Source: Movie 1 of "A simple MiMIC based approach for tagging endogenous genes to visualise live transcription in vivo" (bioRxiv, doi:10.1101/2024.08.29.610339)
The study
The authors make Drosophila stocks that let MS2 or PP7 stem-loop arrays be inserted by crossing into genes carrying a MiMIC insertion, so that transcription of the endogenous gene can be filmed in living tissue.

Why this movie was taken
It tests the method on the gene pxb in a living embryo in nuclear cycle 14. Males with 24xMS2V6 loops in a pxb intron were crossed to HisRFP; nos-2xMCP2xmNeonGreen females, so one of the two pxb alleles is tagged. Magenta: HisRFP, nuclei. Green: maternally supplied MS2 coat protein fused to mNeonGreen, made without a nuclear localisation signal; it binds the loops in new RNA, so an active transcription site should appear as a bright green spot inside a nucleus, over a background of unbound protein. The two panels appear to show the same field: left, green alone; right, green and magenta merged. The paper places the imaged region in the anterior of the embryo. Spinning-disk confocal z-stacks; printed clock 0 to 13 min 05 s, 48 frames (about 17 s apart by the clock). Scale bar length is not stated for the movie.

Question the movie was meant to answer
Can transcription sites of the tagged pxb allele be detected, and if so, where and when?

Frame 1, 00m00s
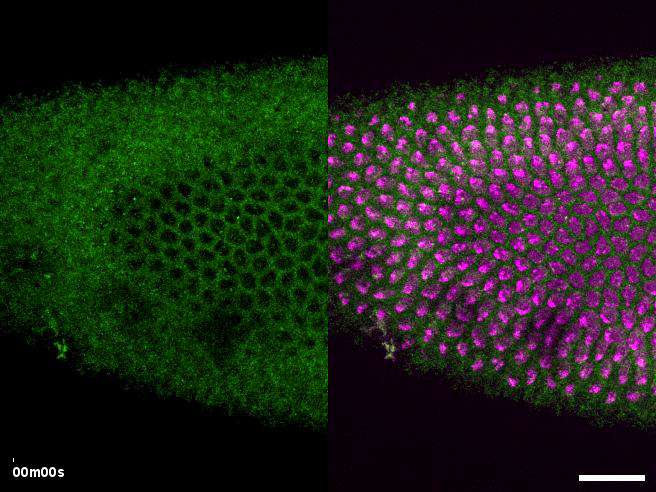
This is the anterior blastoderm of a fly embryo in nuclear cycle 14, when one layer of nuclei lies beneath the surface, membranes normally grow down between them to make cells, and the zygotic genome takes over from maternal products. In each nucleus, RNA polymerase II transcribing the tagged pxb allele would copy the intronic loops into nascent RNA. Maternal MCP-mNeonGreen should gather on those loops, making a spot that lasts while loop-bearing RNA stays at the gene. With only one allele tagged, I expect one site per active nucleus; the untagged allele is silent in this assay. The experiment asks which nuclei switch pxb on, and when.

The nuclei are now in interphase: HisRFP fills rounded, separate nuclei, with no condensed plates or separating chromosomes. Many carry a dense histone patch, probably clustered heterochromatin. Unbound MCP stays mostly in the cytoplasm, as expected without a nuclear localisation signal, so nuclei stand out as dark holes where the embryo faces us; toward the sides, cytoplasm in the projection probably hides them. A few isolated bright points lie on or beside nuclei, but they form no pattern, and one frame cannot separate early transcription from MCP particles. Widespread pxb activity is not yet detectable.

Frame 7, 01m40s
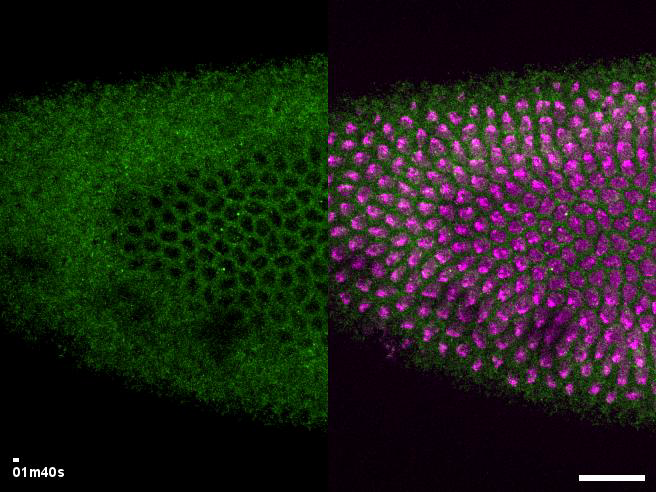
A few anterior nuclei have probably begun transcribing the tagged pxb allele, and the most convincing ones already lie in line with each other. Three bright MCP points stand out among the nuclei facing us. One sits where a point was already present at the start, a second has been there since about 16 s, and the third becomes clear by about 1 min; all hold nearly the same place relative to the surrounding nuclei. A freely diffusing particle would be expected to wander, so this persistence favours MCP held on nascent RNA at a gene.

The three are spread across the embryo over about three nuclear diameters, yet differ by only about one nucleus in distance from the anterior tip, while facing nuclei ahead of and behind them show nothing that lasts. That is the first hint of a narrow transverse band, although three points could still line up by chance. Nearer the tip, a weaker point also recurs at one nucleus from the start until about 1 min 20 s.

The points lie within or at the edge of nuclei, so an immobile MCP aggregate is not excluded. Their staggered appearance would suit nuclei that fire first bursts independently. Nuclei toward the sides are harder to judge.

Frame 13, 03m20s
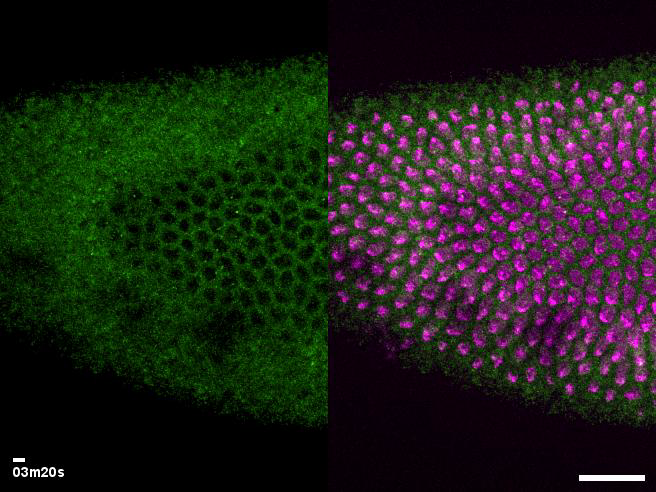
The tagged pxb allele still appears active in only a handful of nuclei, and the likely sites rise and fall separately. Of the three MCP points described earlier, one is present almost throughout and clear at 3 min 20 s. A second drops at about 2 min 30 s, recovers, and is faint again by now. The third declines steadily from about 2 min 13 s and is gone, as expected if polymerase loading stops and the remaining introns are spliced away.

New points keep to the same transverse line. One shows close to the fading sites at about 2 min 47 s to 3 min 04 s, and another appears farther toward the side from 2 min 30 s to 3 min 04 s. A weak point is also seen at the posterior edge of the view at about 2 min 30 s to 2 min 47 s. Nearer the anterior tip, two weak points recur at fixed places.

Few points are detectable in this last frame, but the histone image stays equally sharp, so noise and bursting are likelier causes than a focus change. Facing nuclei on either side of the line remain silent and in interphase, so activation is still restricted, and the alignment makes a narrow pxb band more likely.

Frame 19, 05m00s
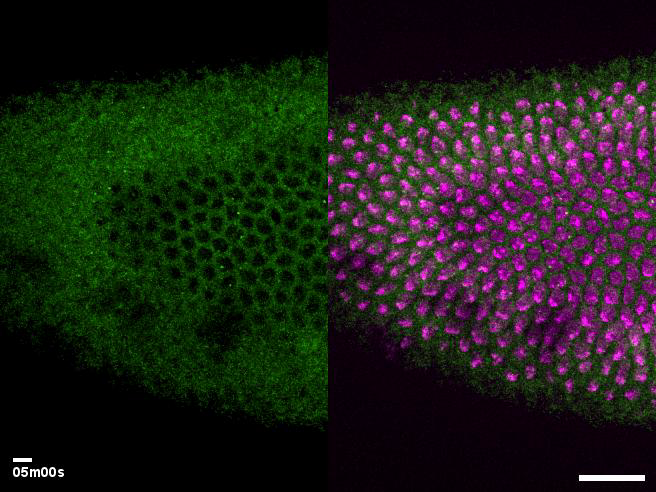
The tagged pxb allele probably stays active in the same line of nuclei, and active sites now show at two other levels along the head-to-tail axis. The strongest MCP point is present at every time from 3 min 37 s to 5 min, at a nearly fixed place beside its nucleus, as expected of a gene reloaded with polymerase while older introns are spliced and lost. A second site in the line comes and goes and is clear again at 5 min, so its earlier loss was not permanent shutdown. A further point appears about one nucleus from the strongest site and is clear at 5 min.

At the posterior edge of the view, a point strengthens from about 3 min 53 s and persists to 5 min. It sits where a weak point showed near 2 min 30 s, so this allele is probably resuming rather than firing for the first time. Several weaker points lie around nuclei nearer the anterior tip, at similar distances from it, although cytoplasmic MCP there makes their nuclear location uncertain.

The nuclei between these levels face us, exclude MCP and would show a site easily, yet carry no lasting point. Their silence suggests that pxb is switched on by position along the axis, not at random.

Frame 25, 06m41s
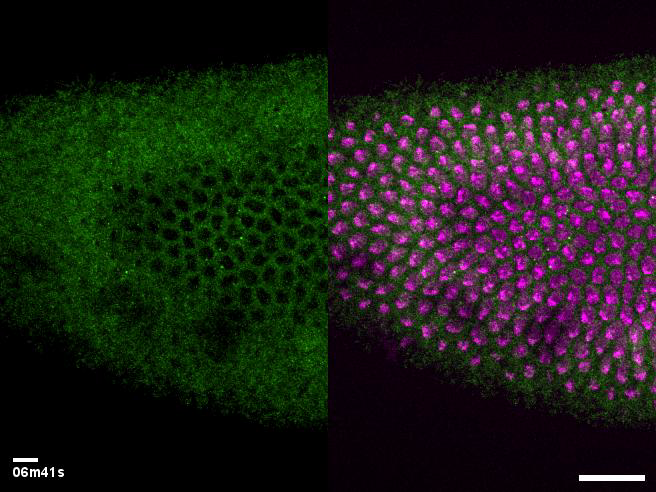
Transcription of the tagged pxb allele probably continues in the same line of nuclei, with each site rising and falling on its own schedule. The MCP point that was strongest at 5 min stays clear until about 5 min 34 s, is lost at 5 min 50 s and 6 min 07 s, returns at 6 min 24 s and is faint by 6 min 41 s. The point about one nucleus away reappears by about 6 min 07 s and is now the brightest of the group. A third site in the line is present at every time in this interval. A general focus change would be expected to dim such near neighbours together, so independent bursting fits better, though noise still contributes.

The site at the posterior edge is also detected throughout, which supports a stable gene. Nearer the anterior tip and toward the side, a point becomes clear at 6 min 41 s; it lies where a weak point recurred between about 1 min 40 s and 2 min 47 s, so it is probably the same allele returning.

Several points sit at nuclear rims, and MCP aggregates remain possible, but aggregates have no obvious reason to line up and to spare the facing nuclei on either side. Those nuclei are still silent, and pxb activity remains confined to narrow transverse levels.

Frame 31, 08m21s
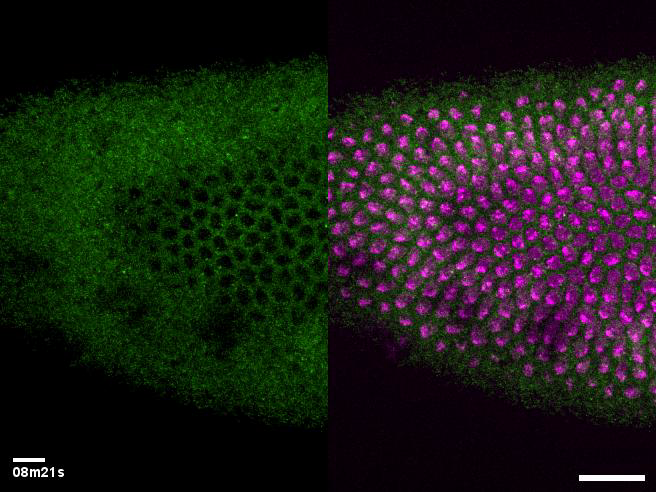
Transcription of the tagged pxb allele probably continues along the same line of nuclei, and the two close neighbours have now swapped roles. The site that was strongest at 5 min and faint at 6 min 41 s is clear again by about 7 min 14 s and stays visible to 8 min 21 s, nearly fixed relative to its nucleus. The neighbour that was brightest at 6 min 41 s fades quickly and returns only weakly. Such an exchange suits genes loaded with polymerase in separate bursts, while spliced introns carry MCP away. Toward the side, a point returns in the same line, where one was seen at about 2 min 30 s.

At the posterior edge, the earlier site persists to 8 min 21 s although it now lies at the very limit of the view. A second point joins it from about 7 min 31 s, one to two nuclei farther across the embryo and at the same distance from the tip. Two neighbours active at one level make a second transverse band likely there.

Nearer the tip, the point toward the side also remains to 8 min 21 s, its nuclear position still uncertain. Facing nuclei between these levels show only brief, single-time flickers, so transcription stays confined to narrow bands rather than spreading.

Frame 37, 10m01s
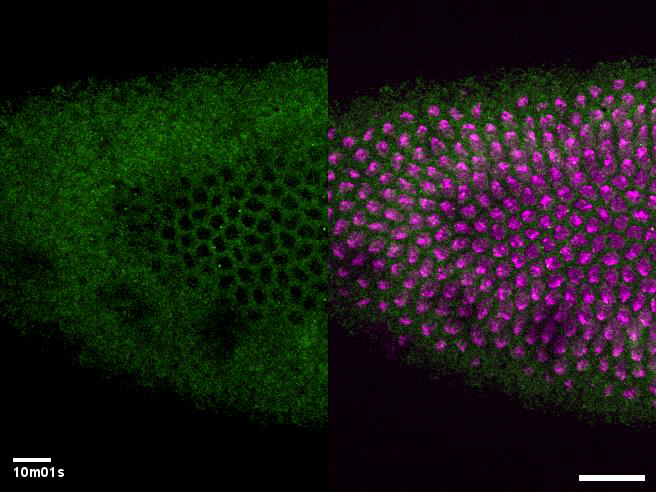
The tagged pxb allele has probably come on again in two neighbouring nuclei nearer the anterior tip, and a long-quiet site in the main band has restarted. One MCP point near the tip appears by about 8 min 54 s and the second by 9 min 11 s; both are weaker by 10 min. They lie where points were seen earlier, one during the first 3 min and the other most clearly near 5 min, so these are probably returning alleles rather than first activation. A rise and fall within one to two minutes fits a short burst: a few polymerases copy the loops, then MCP leaves as the intron is spliced out.

Among facing nuclei, the site that went quiet at about 3 min is visible again from 8 min 54 s at the same place beside its nucleus. An off period of nearly six minutes followed by return suits a gene switching between inactive and active states, and would be unusual for a drifting particle. The leading site persists throughout, its neighbours come and go, and one point at the posterior edge is seen for most of the interval.

All these sites keep to the same transverse levels. Facing nuclei between them carry only isolated flickers, so pxb output rises within its bands without a wider switch-on.

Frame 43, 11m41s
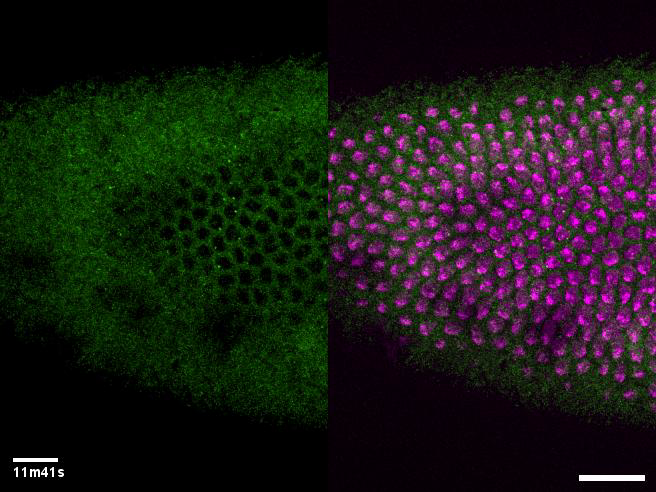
Transcription of the tagged pxb allele probably extends to more nuclei along the main band, still as unsynchronised bursts. The MCP point that was first seen at about 9 min 28 s among the facing nuclei is strong from 11 min 08 s, and a second point beside it becomes clear at 11 min 41 s, too recent to judge. The leading site is seen at every time, and two of the other early sites are visible again at the end. At 11 min 41 s up to nine points of varying strength lie along one transverse line running from the facing nuclei toward the side, which is hard to explain by chance. More nuclei in the band are therefore probably firing, while neighbours ahead of and behind it stay almost empty.

The posterior-edge site is bright at about 10 min 34 s, weakens by 11 min 08 s and is then lost, as expected if polymerase loading stops and the remaining introns are spliced. A neighbour at the same level comes on from 10 min 51 s to 11 min 25 s.

Nearer the anterior tip, a weak point recurs over a nucleus at 10 min 34 s and 10 min 51 s, one near it persists through most of the interval, and another becomes clear from 11 min 08 s. This tip level now looks like a further band, although cytoplasmic MCP blurs it.

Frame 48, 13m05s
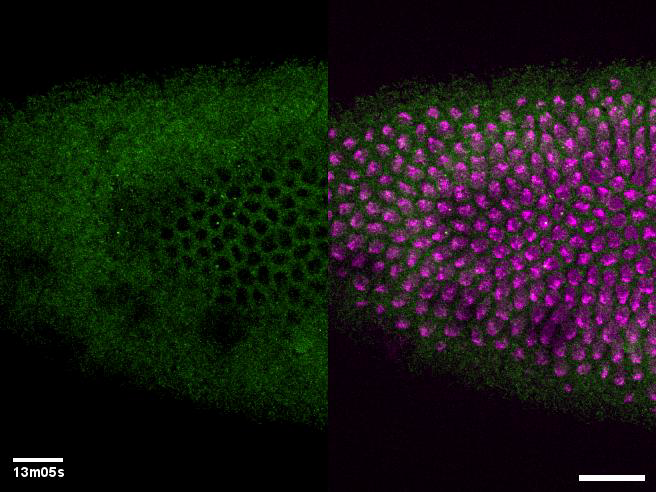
The tagged pxb allele remains active in narrow transverse bands, which are clearest at the end. Nearer the anterior tip, the MCP point that became clear at about 11 min 08 s is present throughout and is brightest at 13 min 05 s, when two or three others accompany it at a similar distance from the tip. This is a sustained site joined by neighbours rather than a sudden new bout, although cytoplasmic MCP there leaves nuclear positions uncertain.

Among facing nuclei, several sites in the main band stay visible from 12 min onward. The close pair I called too recent to judge recurs and both points are present in the last two frames, favouring fixed sites. At 13 min 05 s at least five points lie along the band, one of them the leading site. The posterior edge also keeps a point for most of the interval.

Over 13 minutes the movie thus shows probable pxb transcription that bursts nucleus by nucleus but is restricted by position. Facing nuclei between the bands exclude MCP just as well, yet carry no recurring site, so they act as an internal control against randomly placed aggregates. An embryo lacking the loops would still be the direct test. No broad onset occurs, and because the main band was already hinted at in the first two minutes, its onset probably precedes the movie.

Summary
In this cycle 14 anterior blastoderm, RNA polymerase II copying the tagged pxb allele should make intronic loops that collect MCP-mNeonGreen at the gene, until splicing or transcript release removes them. Nuclei stay in interphase throughout, and those facing us exclude unbound MCP. By 1 min 40 s three points hold their places relative to nuclei and already lie at nearly the same distance from the tip. From then on, points fade and return at fixed places: one is detectable in about 41 of 48 frames, and another goes quiet at about 3 min and returns at 8 min 54 s. Nearly all recurring points fall in a transverse band one to two nuclei wide, in a weaker level nearer the tip, or in a third at the posterior edge of the view, about five to six nuclei apart. Within the main band about half the facing nuclei (8 of 15) carry a point in at least four frames; none of the 44 facing nuclei outside it does. The clear points in the main band rise modestly, from about 2.6 to 4.5 per frame between the first and last two minutes, while the gaps stay almost empty at the same detection limit.

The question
Yes, with some limits. Probable transcription sites of the tagged allele are detectable as few, faint MCP points that persist or recur beside the same nuclei. They are placed in narrow transverse bands: the main one among facing nuclei, hinted at by 1 min 40 s and plainest at 11 min 41 s and 13 min 05 s; one at the posterior edge, with sites from about 2 min 30 s and clearest from 3 min 53 s to 11 min; and a weaker one nearer the tip, clearest after 8 min 54 s. Activity is present from the first frames, so its onset is not captured. Many sites lie at nuclear rims and no embryo without loops is shown, but aggregates would not be expected to spare the facing nuclei between bands. In the study's companion embryo carrying both MS2 and PP7 in pxb, spots also lie in a narrow transverse band and the two labels often coincide or lie close together, which supports real transcription there. Nuclei toward the sides cannot be scored reliably.

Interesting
1. Neighbouring nuclei in the band burst out of step, although they probably receive similar activator levels. The four main sites show little positive correlation in brightness over time, which argues against a shared focus change and suggests that chance promoter switching limits pxb output. Confidence is moderate, because noise is high and few sites were followed. Comparing MS2 and PP7 bursts within single nuclei of a doubly tagged embryo would show whether two copies fire independently.

2. The bands lie about five to six nuclei apart. Sharp transverse stripes with silent nuclei between them suggest that anterior-posterior patterning factors set where pxb is permitted, while bursting sets which permitted nuclei are on. Confidence in the main band is high, in the other two moderate, and in the regulator low. In situ hybridisation for pxb introns alongside gap or pair-rule genes would identify the inputs.

3. Dense histone patches become steadily more distinct in facing nuclei: the brightest parts rise from about 1.4 to 1.8 times the nuclear median, a ratio that uniform bleaching would not change. Clustering of pericentromeric heterochromatin is known to be established in the early embryo with HP1a (PMC8116211), so compaction may be progressing. A gradual shift of the patches toward the imaged depth could look the same, so confidence is low to moderate. Full z-stacks with HP1a labelling would separate the two.

